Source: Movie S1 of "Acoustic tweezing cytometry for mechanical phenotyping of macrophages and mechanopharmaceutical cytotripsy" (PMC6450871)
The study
The authors bind lipid-shelled gas microbubbles, coated with RGD peptide, to integrins on mouse peritoneal macrophages. Ultrasound pulses exert a force on the bubble, and its position over time is used to assess the cell's mechanical properties under different treatments.

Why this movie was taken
It is the untreated control of five conditions (Movies S1–S5). File order and the single-pulse timing point to S1; the frames do not print the treatment. Single bright-field panel, no fluorescence. The label MB and blue arrow mark the microbubble; no other structure is labelled. One 50 ms ultrasound pulse (1.25 MHz, 0.025 MPa) is given, from t = 0 to 50 ms according to the paper, by a transducer tilted 45° to the dish; only horizontal movement is measured. The printed clock runs from -0.05 s to 1 s, with a label for ultrasound status. Recorded at 2000 frames/s; the movie has 196 frames, and whether they are evenly spaced is not stated. Scale bar 10 µm.

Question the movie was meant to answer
Does the position of the microbubble change before, during or after the ultrasound pulse, and if so, with what time course?

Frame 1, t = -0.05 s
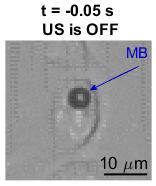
A mouse peritoneal macrophage is at rest here, carrying a gas microbubble that serves as a handle on its cytoskeleton. The curved dark edge beside and below the bubble is probably the cell's margin, which suggests a compact cell 10–15 µm across with the bubble toward one end. Its opposite margin is too faint to trace. The bubble itself is about 5 µm wide and stands out because gas refracts light so differently from water.

RGD on the lipid shell is a ligand for integrins. In adherent cells, bound integrins link through adaptors such as talin and vinculin to cortical actin, which myosin II keeps under tension. A pull on the bubble should therefore load the shell, the integrin bonds, the membrane and the actin cortex in series. Ultrasound will push the bubble by acoustic radiation force for 50 ms. An elastic attachment would let it move quickly and spring back, a viscous one would make it creep and recover slowly, and slipping or remodelled bonds would leave it displaced.

With ultrasound still off, the bubble is round and sits against the cell body, giving the unloaded reference position. One frame cannot show whether it is steady, or how firmly its integrins are coupled to actin.

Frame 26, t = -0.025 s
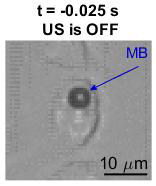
The macrophage and its bubble hold still while ultrasound is off: over these 25 ms the bubble stays round and in the same place beside the cell's curved edge, with no visible drift. The small changes in texture around the cell come and go and are image noise, not ruffling.

This stillness is expected, because actin turnover and myosin-driven remodelling generally take seconds or longer, so the cell probably acts as a passive material on this timescale. It gives a flat baseline, so a visible shift starting with the pulse could be put down to acoustic force rather than to cell crawling or ongoing drift.

It does not prove that the integrins hold the bubble firmly. Even a free bubble this size would wander by thermal motion less than about 0.1 µm in 25 ms, too little to see here, and any buoyant rise would be along the viewing axis. Attachment strength can only be judged under load.

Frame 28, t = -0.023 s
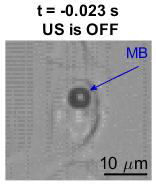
The macrophage stays mechanically quiet over these 2 ms, and the microbubble keeps its place and round outline beside the cell's curved margin. The striped texture that spreads near the cell is an imaging pattern, not membrane movement.

This extends the unloaded baseline without adding evidence about stiffness or integrin attachment. Two milliseconds is far too short for myosin contraction or actin assembly to shift a bubble this size by a visible amount. The clock advances about 1 ms per frame here, so if that spacing continues, the 50 ms pulse will be sampled often enough to separate an early, rapid elastic displacement from slower viscous creep. Movements smaller than the image can resolve could still be missed.

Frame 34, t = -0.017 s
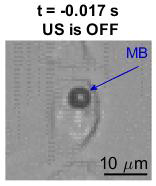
The macrophage and its microbubble remain at mechanical rest through these 6 ms. With ultrasound still off, the bubble keeps its round outline and its place against the cell, and the curved margin does not bend or advance. Since the shell, integrin bonds and cortex carry no acoustic load yet, nothing here tests how stiff or how well anchored they are; the interval only lengthens the flat baseline.

A faint straight edge recurs opposite the curved margin, about 11 µm from it. It may be the cell's other border, which would fit the compact size estimated earlier, but its sharpness varies from frame to frame with the image compression, so the outline stays uncertain. The bright patches between the two edges hold roughly the same positions. They could be refractile cytoplasm or vesicles, and their flicker gives no evidence of organelle transport, which would usually cover only some nanometres in this time.

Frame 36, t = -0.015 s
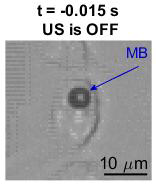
The macrophage and its microbubble stay at mechanical rest for another 2 ms. With ultrasound still off, the bubble keeps its position and round outline beside the curved margin, and the margin keeps its shape, so the unloaded baseline now runs flat to 15 ms before the pulse. Stiffness and integrin anchorage remain untested.

The earlier suggestion that the faint straight edge might be the cell's other border now looks weaker, because it breaks into stripes within these 2 ms, as the compression pattern does elsewhere; no membrane would retract that fast while the bubble and opposite margin stayed still. The cell's width is therefore less certain than the 11 µm spacing implied. The bright patches next to the bubble persist in about the same places, so they more likely reflect real refractile material, probably cytoplasm or vesicles, although their changing outlines are too close to the flicker to count as movement.

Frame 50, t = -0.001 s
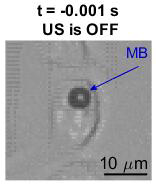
The macrophage and its microbubble reach the end of the unloaded period without a visible mechanical change. The bubble keeps its round outline and its place beside the curved margin through these 14 ms, and ultrasound is still off 1 ms before the expected pulse. The quiet baseline now spans about 49 ms, nearly the length of the pulse itself. Any spontaneous cell movement or bubble drift over that time is therefore too small to see here, probably less than a few tenths of a micrometre, and a larger sideways shift during the pulse would be hard to blame on either.

The straight edge opposite the margin fades and returns within milliseconds while the bubble and margin stay fixed, which further weakens its reading as a cell border. The integrin–actin linkage has still not been tested by acoustic load, so its stiffness and anchorage remain unknown.

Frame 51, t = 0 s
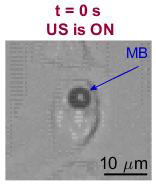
The macrophage now enters the loading phase, since the ultrasound label has switched on, but its microbubble has not visibly moved. It keeps the same place beside the curved margin, which also keeps its shape, so any first displacement is below what the image resolves.

This does not show that the cell is stiff. The frame falls at the very start of the pulse, and the integrin-linked cortex may have carried load for well under a millisecond. Inertia is negligible for a bubble this small, so its displacement should build up at a rate set by acoustic force against fluid drag and the viscous and elastic resistance of the attachment. That probably takes milliseconds or longer.

The gas core should also be pulsating at 1.25 MHz, far too fast for a 2000 frames/s camera to follow, and the unchanged outline says little about it. This frame is best used as the zero-displacement reference for the pulse.

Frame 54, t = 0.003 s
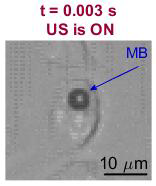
The acoustic load now appears to be straining the macrophage's attachment to the bubble. Over 3 ms the microbubble shifts about 0.2-0.4 µm along the cell's curved margin, toward the bright patches in the presumed cell body. The shift is near the resolution limit, but it builds in one direction and holds in successive frames, unlike the baseline flicker. Its start within milliseconds of the pulse fits radiation force rather than crawling or myosin contraction.

Water drag at roughly 0.1 µm/ms would be only some 5-15 pN. If the radiation force is much larger, as is likely, the integrin-linked cortex is already carrying most of it. The gradual rise suggests viscous resistance, probably from membrane, cytoplasm and actin network, although bond stretching or bubble rolling could contribute. The margin stays in place, so any deformation is probably local to the attachment. Recoverability can only be judged after the pulse.

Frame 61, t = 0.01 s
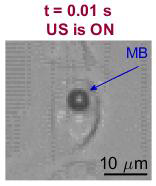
The macrophage's attachment resists the acoustic push more strongly as it stretches. The microbubble gains another 0.25 µm or so in the same direction over these 7 ms, against about 0.4 µm in the first 3 ms, so its average speed has fallen roughly fourfold while the total shift has reached about 0.65 µm. If the acoustic force is steady, a purely viscous attachment fits poorly, because it would keep creeping at a constant rate. More likely, the stretched integrin-actin linkage and cortex build elastic tension while their viscous part relaxes over milliseconds. Myosin-driven reinforcement usually takes seconds, so this is probably passive mechanics.

The curved margin shifts by less than about 0.1 µm, far less than the bubble, which still suggests mainly local strain. No sudden jump suggests large-scale bond rupture, but gradual rolling or slip remains possible.

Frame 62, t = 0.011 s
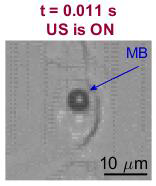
The macrophage's attachment holds the bubble under load with no visible further yield in this 1 ms. The microbubble keeps its displaced position beside the curved margin, and neither the margin nor the bright patches shift with it. This does not establish a plateau: at the average rate of the previous 7 ms, the bubble would advance only about 0.03-0.04 µm, too little to see here. Slow viscous creep and an elastic balance between acoustic force and cortical tension both remain possible. The absence of a jump argues against sudden large-scale release of the integrin bonds, although single bonds could break and rebind unseen.

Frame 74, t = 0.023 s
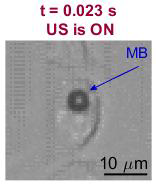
The macrophage's attachment keeps yielding slowly under the acoustic load. Over these 12 ms the microbubble edges roughly another 0.1-0.2 µm along the curved margin toward the bright patches. The step is small, but the outline and bright centre move together and in the same direction as before. An elastic balance already reached at 11 ms now looks less likely.

The average rate, about 0.01-0.015 µm/ms, is far below that of the first 3 ms. A quick early yield followed by slow creep is what a viscoelastic linkage would give. Adherent cells pulled through integrin-bound beads also creep along a weak power law [PMC8144563], because the cortex and cytoplasm relax over many timescales. Here the strained actin network and membrane probably do the same, though bubble rolling, gradual bond slip or a changing acoustic force could look alike.

The margin has shifted by no more than about a tenth of the bubble's travel since the pulse began, so strain probably remains mainly local, and no jump suggests detachment.

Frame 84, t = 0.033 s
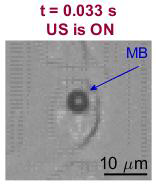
The macrophage's attachment is still giving way slowly under acoustic load, two-thirds of the way through the pulse. Over these 10 ms the microbubble advances about 0.1-0.2 µm further along the curved margin toward the bright patches, as one round body and without a jump. The step is near the resolution limit, but it again follows the earlier direction. Adding the steps gives roughly 0.5-1 µm since the pulse began.

The creep rate is about the same as in the previous interval, so the attachment has not visibly settled at an elastic limit. A single spring and dashpot relaxing within a few milliseconds fits poorly. Broader relaxation in the actin cortex and cytoplasm, or an added viscous flow, would fit better; slow slip of integrin bonds or bubble rolling remains possible.

The margin looks thinner only at the end, which is probably compression rather than deformation. After the pulse, elastic stretch should recover, while flow or slip should leave a residual shift.

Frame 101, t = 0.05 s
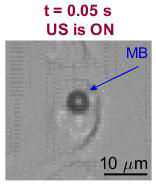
The macrophage's attachment is still yielding slowly when the pulse reaches its nominal end. Over these 17 ms the bubble creeps another 0.1 µm or so in the same direction and reaches about 1.05 µm from its resting place, the largest shift of the pulse. The rate, about 0.007 µm/ms, is roughly half that of the previous intervals, so the creep slows but has not reached a plateau.

Such steadily slowing creep is expected of an actin network that relaxes over many timescales; over 50 ms it cannot be told from an early elastic yield with slow viscous flow added. A declining force, bubble rolling or bond slip could also contribute. Attachment clearly survives, since the bubble stays beside the cell. The curved margin has shifted by about 0.1 µm along with it since onset, a tenth of the bubble's travel, so most of the strain probably lies near the bubble but a little seems to reach the cell edge.

With the label still on, this frame is best used as the end-of-load reference. How much the bubble returns after this will help separate stored elastic strain from flow or bond slip.

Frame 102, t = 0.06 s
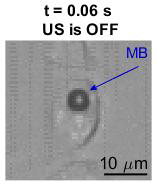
The macrophage pulls the microbubble back once the acoustic load is gone, so its attachment stored elastic energy during the pulse. In the 10 ms after the label switches off, the bubble recoils about 0.4 µm away from the bright patches, opposite to its drift under load. Its outline and bright centre move together, and the curved margin seems to give back part of its much smaller shift.

An untethered bubble would simply stop, because water drag damps its motion within microseconds. Buoyancy, under 1 pN, is too weak even for the roughly 2 pN of drag this return would need. The restoring force therefore probably comes from the stretched integrin-actin linkage, cortex and membrane. Myosin usually acts too slowly to explain it.

The average return, about 0.04 µm/ms, outpaces the late creep several-fold. It recovers a little over a third of the 1.05 µm displacement, which argues against slip or viscous flow as the only cause. Later frames must show whether the rest is slow viscoelastic recovery or lasting displacement.

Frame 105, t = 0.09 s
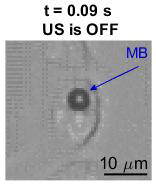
The macrophage keeps drawing the bubble back, but far more slowly, so its recovery has a fast elastic phase followed by slower viscoelastic relaxation. Over 30 ms the microbubble edges about 0.1-0.2 µm further from the bright patches, against about 0.4 µm in the first 10 ms after the pulse. The step is small but continues the recoil direction, while the curved margin shows no clear further shift.

The average return rate is roughly a tenth of the earlier one. As tension in the integrin-actin linkage and cortex falls, less force remains to pull against viscous resistance from the actin network, membrane and cytoplasm. This mirrors the quick yield and slow creep under load, as expected from one viscoelastic attachment.

About 0.5 µm, roughly half of the peak displacement, is still unrecovered 40 ms after the pulse. Unfinished relaxation, lasting flow or bond slip could each explain it.

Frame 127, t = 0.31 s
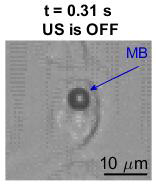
The macrophage's attachment is still relaxing, but ever more slowly. Over these 220 ms the bubble returns about another 0.2 µm away from the bright patches, while the curved margin stays put. The return is gradual, with single steps too small to see, but it keeps one direction. Continuing at the previous rate would have carried the bubble roughly 0.7-1.5 µm, so the recoil has clearly slowed. Frames are now about 10 ms apart, so this slowdown is in real time, even though playback covers it quickly.

The integrin-actin linkage, cortex and membrane therefore release part of their strain within 10 ms and another part over hundreds of milliseconds, a spread of timescales that fits the broad relaxation seen in other adherent cells. About 0.3 µm, nearly a third of the peak, remains unrecovered. Further slow relaxation, viscous flow or bond slip could each account for it.

A free bubble this size would wander about 0.2 µm in this time, but in no preferred direction, so its steady return toward the resting place supports continued tethering.

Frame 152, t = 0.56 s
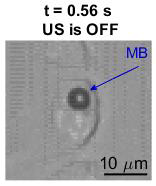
The macrophage's attachment has entered a very slow tail of recovery. Over these 250 ms the microbubble returns only about 0.05 µm further, too little to see from frame to frame but present when many frames are averaged, and the curved margin keeps its place. The fast recovery is over about half a second after the pulse, and about 0.25 µm of displacement, a quarter of the peak, remains.

Slow relaxation of this kind is expected if the cortex recovers along a weak power law, with progress depending on the ratio of elapsed times, because recovery time has only about doubled here. The remaining offset is harder to explain that way: a linear power-law material creeping as this attachment did under a steady force should have come back to within about 0.1 µm by now. Some lasting flow, bond slip or bubble rolling is therefore likely. In other adherent cells, pulled through RGD-coated beads, a plastic part was likewise needed to describe recovery [PMC11935143].

No delayed active pull appears either. Calcium signalling or integrin reinforcement could have begun unseen, but myosin-driven movement usually takes seconds.

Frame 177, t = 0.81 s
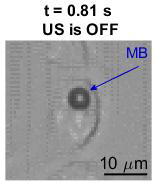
The macrophage's attachment stays at mechanical rest through these 250 ms, with no sign of further recoil or a delayed active response. The microbubble remains within about 0.1 µm of its earlier place and the curved margin does not shift, so any slow relaxation of the cortex is still too small to see about 0.76 s after the pulse.

Together with the previous interval, the bubble has been nearly still for half a second. A free bubble this size would typically wander about 0.3 µm along one axis in that time, or less if the nearby cell surface slowed it, so continued tethering gains some support. Enough integrin bonds probably survived the load to hold it, though stillness cannot show how many or whether some were replaced.

The bubble's diameter is also unchanged at about 5 µm, so its lipid shell has kept most of its gas, and shrinkage is unlikely to have produced the apparent recoil.

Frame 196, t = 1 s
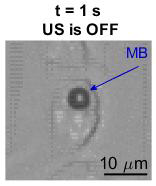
The macrophage's attachment ends the recording close to mechanical rest. Over these last 190 ms the microbubble and the curved margin show no lasting shift beyond flicker, so neither further creep recovery nor an active pull can be made out. Slower cortical remodelling could still follow.

The bubble has moved less than 0.1 µm in about 0.7 s, when a free one would typically wander about 0.35 µm along one axis. This again favours tethering, but not specifically through integrins: nonspecific adhesion could also hold it, and no unbound or blocked control is shown here.

Taken together, the bubble was steady before the pulse, shifted quickly and then crept to about 1.05 µm under load. Afterwards it recoiled by over a third within 10 ms, by about half within 50 ms, and then ever more slowly over hundreds of milliseconds. That is most simply passive viscoelasticity of the attachment and actin cortex. The return is incomplete within this recording: about 0.2 µm, a fifth of the peak, remains, probably from flow or bond slip with perhaps a very slow tail. Without the acoustic force these displacements cannot give a stiffness.

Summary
The macrophage probably holds the bubble through RGD-bound integrins linked by adaptors to its actin cortex, so acoustic force on the gas strains this chain and the nearby membrane. The bubble stayed still to within about 0.02 µm from -0.05 to -0.001 s, which makes spontaneous movement an unlikely cause of what followed. Once ultrasound came on at 0 s, it shifted about 0.4 µm within 3 ms along the cell's curved margin, then crept ever more slowly to about 1.05 µm at 0.05 s without reaching a plateau. After the pulse it recoiled about 0.4 µm by 0.06 s. About 0.5 µm remained at 0.09 s, 0.3 µm at 0.31 s, 0.25 µm at 0.56 s and 0.2 µm at 1 s. The behaviour fits a passive viscoelastic attachment that stores most of its strain elastically, releases it over a wide span of times and keeps a small part. Integrin-bound bubbles on human stem cells, given 50 ms pulses at somewhat higher pressure, also crept, recovered and kept a residual near 0.3 µm [PMC10590420].

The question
Yes, the microbubble's position changes with the pulse. It is steady before it (-0.05 to -0.001 s), already displaced 1 ms after onset, and at about 0.65 µm by 0.01 s. Creep continues through 0.023 and 0.033 s to the end of the pulse at 0.05 s, close to a weak power law with exponent near 0.3, though an early yield plus steady flow fits equally well. Recovery is a little over a third by 0.06 s, about half by 0.1 s and nearly four-fifths by 1 s. The first 10 ms of recoil fall between two frames, so its fastest part is not resolved, and one bubble on one cell cannot fix a unique model. Vertical motion is unmeasured, and without the force there is no stiffness.

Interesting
First, about a fifth of the displacement is still present at 1 s. A linear power-law material creeping as this one did under steady force should have returned to within about 0.05 µm, so lasting flow, bond slip or bubble rolling probably adds to slow recovery. Confidence is moderate, because constant force is assumed. Repeated pulses of different length on one bubble, with labelled integrins, would show whether the offset grows with load.

Second, the curved margin shifts by about 0.1 µm in step with the bubble under load and by about half of that afterwards, while the other lines in the field stay put. A little of the load may therefore reach the cell edge. Confidence is low, because the shift is small and compression could add to it. Uncompressed recordings with a membrane dye and surface beads would map the strain.

Third, no ruffle, cup or active pull appears by 1 s, although macrophages can engulf bound particles. In the study's fixed macrophage, under the same pulse timing, the bubble moved only about 0.4 µm and nearly stopped creeping by about 10 ms. This fits a cross-linked, stiffer network and suggests that the long creep here comes largely from the uncross-linked cell, but single cells with different bubbles cannot prove it. Calcium and actin imaging for minutes after the pulse, against unpulsed bubbles, would show whether an active response follows.

